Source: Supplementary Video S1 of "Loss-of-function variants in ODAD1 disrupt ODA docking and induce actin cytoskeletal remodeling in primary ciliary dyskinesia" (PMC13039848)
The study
The authors study patients with primary ciliary dyskinesia, an inherited disorder of motile cilia, who carry variants in ODAD1, a gene encoding a component of the complex that docks outer dynein arms in the cilium. They examine airway cells from patients and healthy controls by high-speed video, electron microscopy and other methods.

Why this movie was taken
It is the healthy-control recording in a set whose other movies show patients' nasal cells. Nasal epithelial cells were freshly collected by swab or brush, suspended in M199 medium, left to settle in a glass-bottom dish and filmed within 3 h at 37 °C. Such samples are a mixture of cells with some mucus and debris. Single panel, greyscale differential interference contrast, no fluorescent marker; 60× oil objective. Methods give 255 frames per second; no clock is printed, and the file holds many repeated frames (about 500 distinct of 2000), so playback timing is uncertain. Scale bar 20 µm.

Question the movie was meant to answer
Do the cilia on these control cells move, and if so, how fast, in what pattern and how regularly?

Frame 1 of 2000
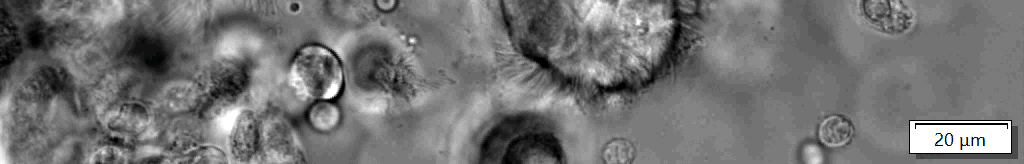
These are nasal epithelial cells freed from the airway lining, where multiciliated cells normally carry hundreds of motile cilia each and sweep mucus toward the throat. Each cilium bends because dynein arms, burning ATP, slide neighbouring microtubule doublets against one another. From other work, the outer arms supply much of the power and set beat frequency, while inner arms mainly shape the bend. ODAD1 belongs to the complex that anchors outer arms to the doublets, so its loss would be expected to slow or stop the beat. This healthy sample sets the reference for speed, pattern and regularity.

The epithelium survives here as fragments. A rounded cluster roughly 40 µm across bears a fringe of fine cilia about 6 µm long on its outer edge, so its apical faces point into the medium, where cilia can beat freely. A smaller ciliated cell or fragment lies beside a pair of smooth, rounded bodies, and a crowded clump of cells sits at the opposite side from the open medium. The scattered granular round cells without visible cilia are probably leukocytes or detached epithelial cells. The cilia are plainly present and splayed at varied angles, which fits different beat phases, but one still cannot show that they move.

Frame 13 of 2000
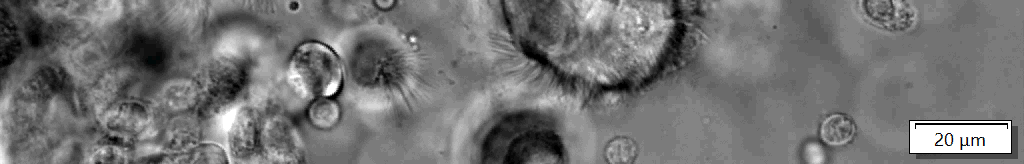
The cilia are alive and beating, which the first still could not show. On the small ciliated cell the tuft starts bunched and bent, then turns into a field of dark dots, probably cilia cut across as they swing through the focal plane, and then spreads outward as long, straight shafts. The cell body and its smooth neighbours stay almost in place, so drift cannot explain this; dynein-driven doublet sliding in each axoneme probably does. Most cilia of the tuft change posture together, as expected if their basal bodies share an orientation and the moving fluid couples them.

The larger cluster's fringe also changes angle, with different stretches of its edge in different postures, so the beat is not one uniform sweep. The tuft then stays splayed with only slight changes. That could be a slow phase or a pause between strokes, but repeated frames make it unsafe to read a duration, frequency or effective-stroke direction yet.

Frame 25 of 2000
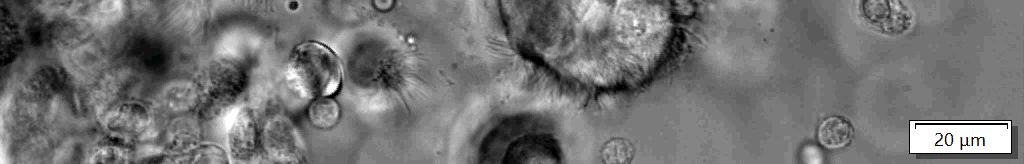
The cilia keep beating, and the larger cluster now shows the bending itself. On the shoulder facing the small ciliated cell, cilia that stood out as long, gently arched shafts become shorter-looking and more steeply curved, and those nearest the fringe's middle swing toward the cell surface's normal. Because the cell border beneath them shifts by less than a micrometre, the shape change probably comes from dynein sliding doublets unevenly, with some apparent shortening as shafts tilt out of focus.

Neighbouring cilia lean at gradually shifting angles, while the far side separates from a dense fringe into distinct curved shafts. This fits staggered beat phases, but the rounded surface also fans the cilia out, so a metachronal wave is not established. The small tuft bends its outer shafts again, so its earlier quiet spell was not an arrest.

The loose round cells and the larger cluster move about 0.7 µm in roughly the same direction, while the smooth bodies beside the small cell move only about 0.1 µm. The shift is therefore local, which fits a push or flow from the cluster's cilia better than drift of the whole sample.

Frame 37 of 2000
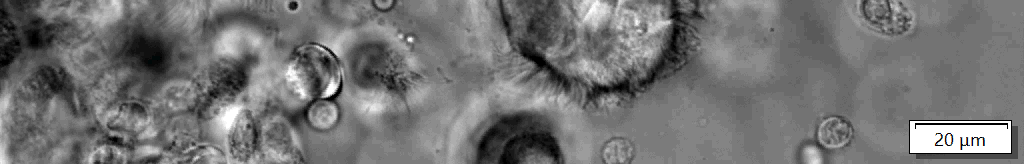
The cilia of the small cell are bending back into a posture they have already passed through, so their movement is now recognisably cyclic. The tuft starts with its long shafts spread. It then draws in over roughly 12 to 16 file frames, about twice as long as it took to open, with fewer straight shafts reaching outward and more dark dots over the apical surface, as expected when cilia tilt across the focal plane. It ends compact, its remaining shafts leaning to one side. This probably reflects dynein activity switching between opposite sides of each axoneme, as the switch-point model proposes (PMC6249098). The faster opening is the likelier effective stroke, but that is a guess, because the cilia also move through focus.

On the larger cluster, the far-side cilia fold from separate shafts back into a dense mat, reversing their earlier change, while those on the shoulder facing the small cell shorten, then fan out again. Different stretches of epithelium are thus at different beat phases, still without a traceable wave.

The crowded clump's cells shift only slightly, probably jostled by nearby beating or drift. Frequency remains unmeasurable while frames repeat.

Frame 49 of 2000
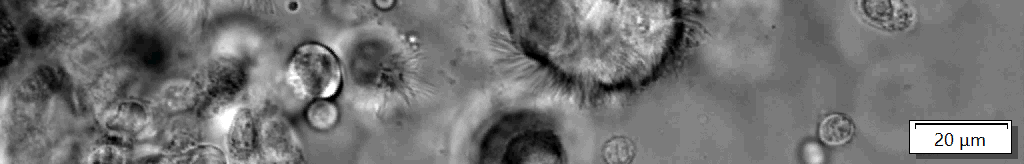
The small cell's cilia open out again by a route they have taken before, which suggests that each beat follows a repeatable waveform. The compact, leaning tuft loosens, passes through a stage when dark dots crowd the apical surface, then extends long, nearly straight shafts toward the larger cluster. This is the same order seen at the start, so the axonemes are probably running through the same sequence of dynein activation rather than twitching irregularly. One repeat cannot establish a steady rhythm.

On the larger cluster, cilia on the shoulder facing the small cell lengthen into a straight fan and largely hold it, while the far-side mat thins into separate, curved shafts. The two stretches thus open in overlapping time here, although they still differ in posture. Their relative timing remains too coarsely sampled to trace a wave.

The cell bodies barely move, so the changes are ciliary.

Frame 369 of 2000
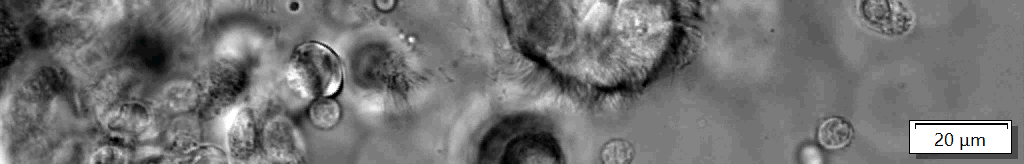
The ciliated cells are still beating after several cycles, with no obvious loss of reach or coordination, so their dynein motors remain active and are presumably still supplied with ATP. The small cell's cilia draw in to a compact tuft crowded with dark dots, spread into long radiating shafts, then close again, the same order as before. One round takes about 41 file frames, varying by less than one frame over the nine openings so far, which shows a regular rhythm; repeated frames still prevent conversion to hertz.

On the larger cluster, shoulder cilia are strongly hooked as they begin to unfold, then straighten into a fan while the small tuft is open, and fold as it closes. The two fringes thus overlap in phase again, perhaps through shared fluid or by chance.

The loose round cells rock by about half a micrometre and remain near their earlier places, so there is no sustained transport. Cells in the clump also rock and return, with a longer round of about 49 file frames. They are therefore more likely driven by cilia of their own than by the tuft or by drift.

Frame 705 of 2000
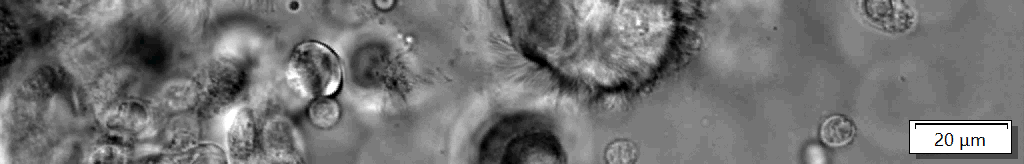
The cilia are still beating in the same pattern, so the dynein motors have kept their output and order through several more rounds. The small cell's tuft again starts compact, spreads into long shafts, holds them for part of the round, then draws in. It has repeated this about every 41 file frames so far, a regular beat that still cannot be converted to hertz.

The larger cluster's shoulder cilia now run nearly opposite to the tuft: they stand in a long fan while it is compact, hook and fold while it is spread, and fan out again as it closes. Since both fringes keep beating fully, they probably have separate rhythms rather than a shared one, and their earlier overlap has slipped.

The crowded clump takes part too. A mottled, dark-edged surface, probably a ciliated apical face seen out of focus, loses its sharp edge mid-round and regains it, while an elongated cell beside it shifts about half a micrometre and returns. The clump's round, about 49 file frames so far, is longer than the tuft's, so cilia within the clump probably rock it. The loose round cells rock by up to about 0.9 µm but end near where they began, so they show no sustained transport.

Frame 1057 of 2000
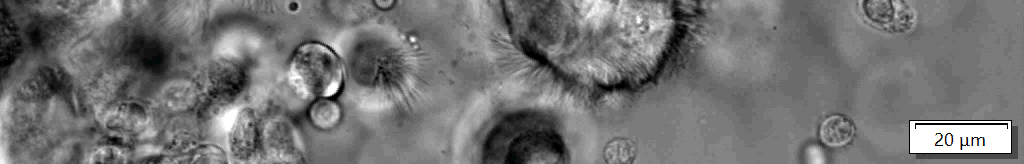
The multiciliated cells are still beating with unchanged reach and order, so their dynein motors and ATP supply are holding up, as expected of healthy axonemes with intact outer arms. The small cell's cilia stay spread for roughly half a round, draw in to a dotted, compact tuft, then reopen faster than they closed. The beat has kept to about 42 file frames, with scatter below one frame, though this still does not give a rate in hertz.

The larger cluster's shoulder cilia hook briefly as the tuft closes, but fan out again while the tuft is still compact. The two fringes therefore overlap only partly here, a third phase relation between them, which fits separate rhythms better than locking through the shared fluid.

In the clump, the elongated cell looks narrow and crisply edged while the tuft is open, then softens as the neighbouring mottled surface regains its dark rim. The cell is probably being tilted by cilia in the clump. Vibration of the whole sample is less likely, because the loose cells rock together with one another but hardly with the clump.

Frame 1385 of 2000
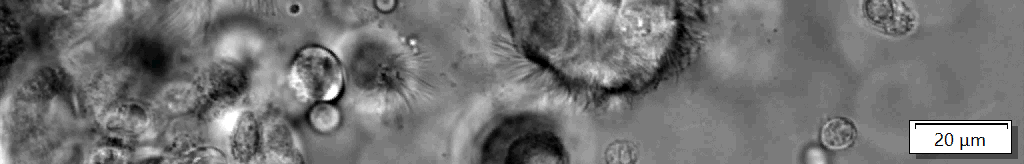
The multiciliated cells are in essentially the same state many rounds later. Their cilia keep full reach and the same order of bending, with no sign that dynein output is fading. The small cell's tuft opens quickly from compact to spread, stays open for about half the round, then draws in more slowly and starts to reopen. Successive openings are 42 file frames apart, so by 48 frames it is already slightly more spread than at the start. The rhythm has varied by less than 2% between beats so far.

The larger cluster's shoulder cilia again hook briefly as the tuft closes and fan out before it reopens, so a staggered phasing of the two fringes recurs.

In the clump, the elongated cell shifts roughly 0.8 µm along its length and returns as the neighbouring mottled surface sharpens and softens. It is crispest here when the tuft is compact, whereas earlier it was crisp while the tuft was open. Its timing follows its mottled neighbour, not the tuft, so the clump is probably rocked by its own cilia. The loose cells rock by up to about 1.3 µm but still show no net transport.

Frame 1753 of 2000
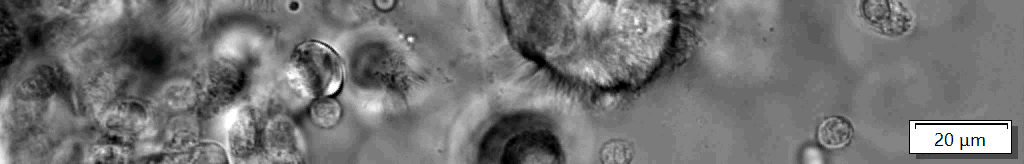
The multiciliated cells still beat with full reach near the recording's end, with no visible sign of fatigue, so dynein activity and ATP supply probably remain adequate. The small cell's cilia are compact and dotted early in this round, spread into long shafts through its middle, then draw in again, keeping their beat of about 42 file frames. The larger cluster's shoulder cilia fan out before this tuft opens and fold again by the end, so their stagger persists, with no wave traceable from one fringe to the other.

In the clump, the elongated cell shifts and sharpens over the first third, then returns more slowly as the neighbouring mottled surface regains its dark rim. It is crispest as the tuft begins opening, so its timing against the tuft still varies between rounds, as expected if the two beat at different rates.

Loose cells also rock by about a micrometre, largely returning within the round. They move with one another and partly with the larger cluster, but hardly with the clump, so oscillating flow from the cluster's cilia is a better explanation than motion shared by the whole sample.

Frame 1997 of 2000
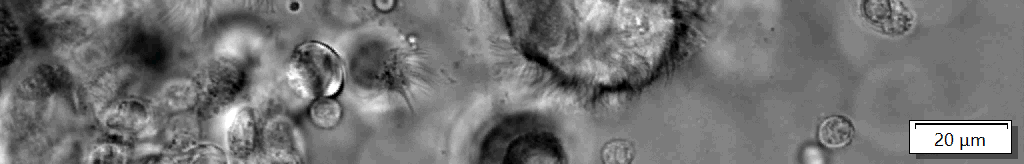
The multiciliated cells finish the recording with the same beat, so this control shows sustained, cyclic ciliary motion with no visible loss of reach. The small cell's cilia begin spread, draw in within about a quarter of the round, stay compact and dotted, then reopen to long shafts and start to draw in again by 48 file frames.

The larger cluster's shoulder cilia fan out as that tuft closes, stay extended while it is compact, and fold as it reopens, nearly opposite to the overlap seen early on. The two fringes keep different rhythms: the shoulder repeats about every 38 file frames and the tuft every 42, so fluid coupling has not locked them. In the clump, which repeats about every 50, the elongated cell is crispest as the neighbouring mottled surface loses its dark rim, then both recover.

At 255 frames per second, the tuft's 42 file frames would mean about 6 Hz, or about 24 Hz if only distinct frames count; the rate therefore stays unresolved.

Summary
These multiciliated nasal cells bend their cilia as dynein slides microtubule doublets, normally to move mucus over the airway. Detached, they stir the medium. From frame 1 to 1997 the small cell's tuft opens 48 times from a compact, dotted posture into long shafts and closes again, with no gap. One beat takes 41.9 file frames and varies by less than 2%, so the 48-frame repeats compared frame by frame overshot each beat slightly. The tuft's excursion is equally steady. The larger cluster's shoulder cilia hook and straighten about every 38 file frames, less evenly, so they gain roughly four beats on the tuft and pass in and out of step with it. The crowded clump rocks about every 50 file frames. Loose cells rock by about a micrometre, together with one another and partly with the cluster, without net transport. The cilia show no lasting loss of reach, so dynein output and ATP supply probably held up, as expected with anchored outer arms, although the movie cannot show those arms.

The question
The movie answers this partly. The cilia clearly move: the tuft changes posture across frames 1 to 49, and still does so in the rounds ending at frames 369, 1385 and 1997. By contrast, the splayed cilia of the cell filmed in the companion patient movie PCD-1 stay almost fixed. The tuft's beat is very regular, and the shoulder's is rhythmic but less even. The pattern is a repeated opening and closing with pronounced bending and different rates on different cells. On the shoulder the bending pattern usually moves toward the fringe's middle, but it stays coherent for only about 2 µm. That could be the cilia's own sweep, so a metachronal wave is not established. Speed is not settled. At 255 frames per second, 41.9 file frames give about 6 Hz, while the 10.5 distinct frames per beat give about 24 Hz. Healthy nasal cilia at 37 °C had 5th to 95th percentiles of 6.3 to 13.5 Hz in children and 5.4 to 11.9 Hz in adults (PMC7545929). The lower reading fits but would mean that only about 64 distinct images were shown per second; the higher follows the stated camera rate but is unusually fast. The original recording is needed to choose.

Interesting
First, neighbouring groups of cilia keep their own rates: about 38, 42 and 50 file frames per beat on the shoulder, tuft and clump. Fluid coupling over these distances seems too weak to lock them. My confidence is moderate to high that the rates differ and low on why. Repeating this in thicker medium would test coupling.

Second, the tuft's beat is asymmetric: it opens in about 6 file frames and closes in about 9, measured over the middle of each change, in every beat that could be compared. The opening may be the effective stroke, since airway cilia have unlike effective and recovery strokes (PMC11312401), but movement through focus could distort this. My confidence is high in the asymmetry and low in naming the strokes. Side-view filming with tracer beads would decide.

Third, each neighbourhood rocks at its local ciliary rate. The clump's elongated cell stays opposite in phase to its mottled neighbour throughout but drifts against the tuft, so the clump's own cilia probably push it. The loose cells probably ride an oscillating flow from the cluster, because motion shared by the whole sample would move the clump with them. My confidence is moderate. Tracking tracer beads and blocking dynein would test this.

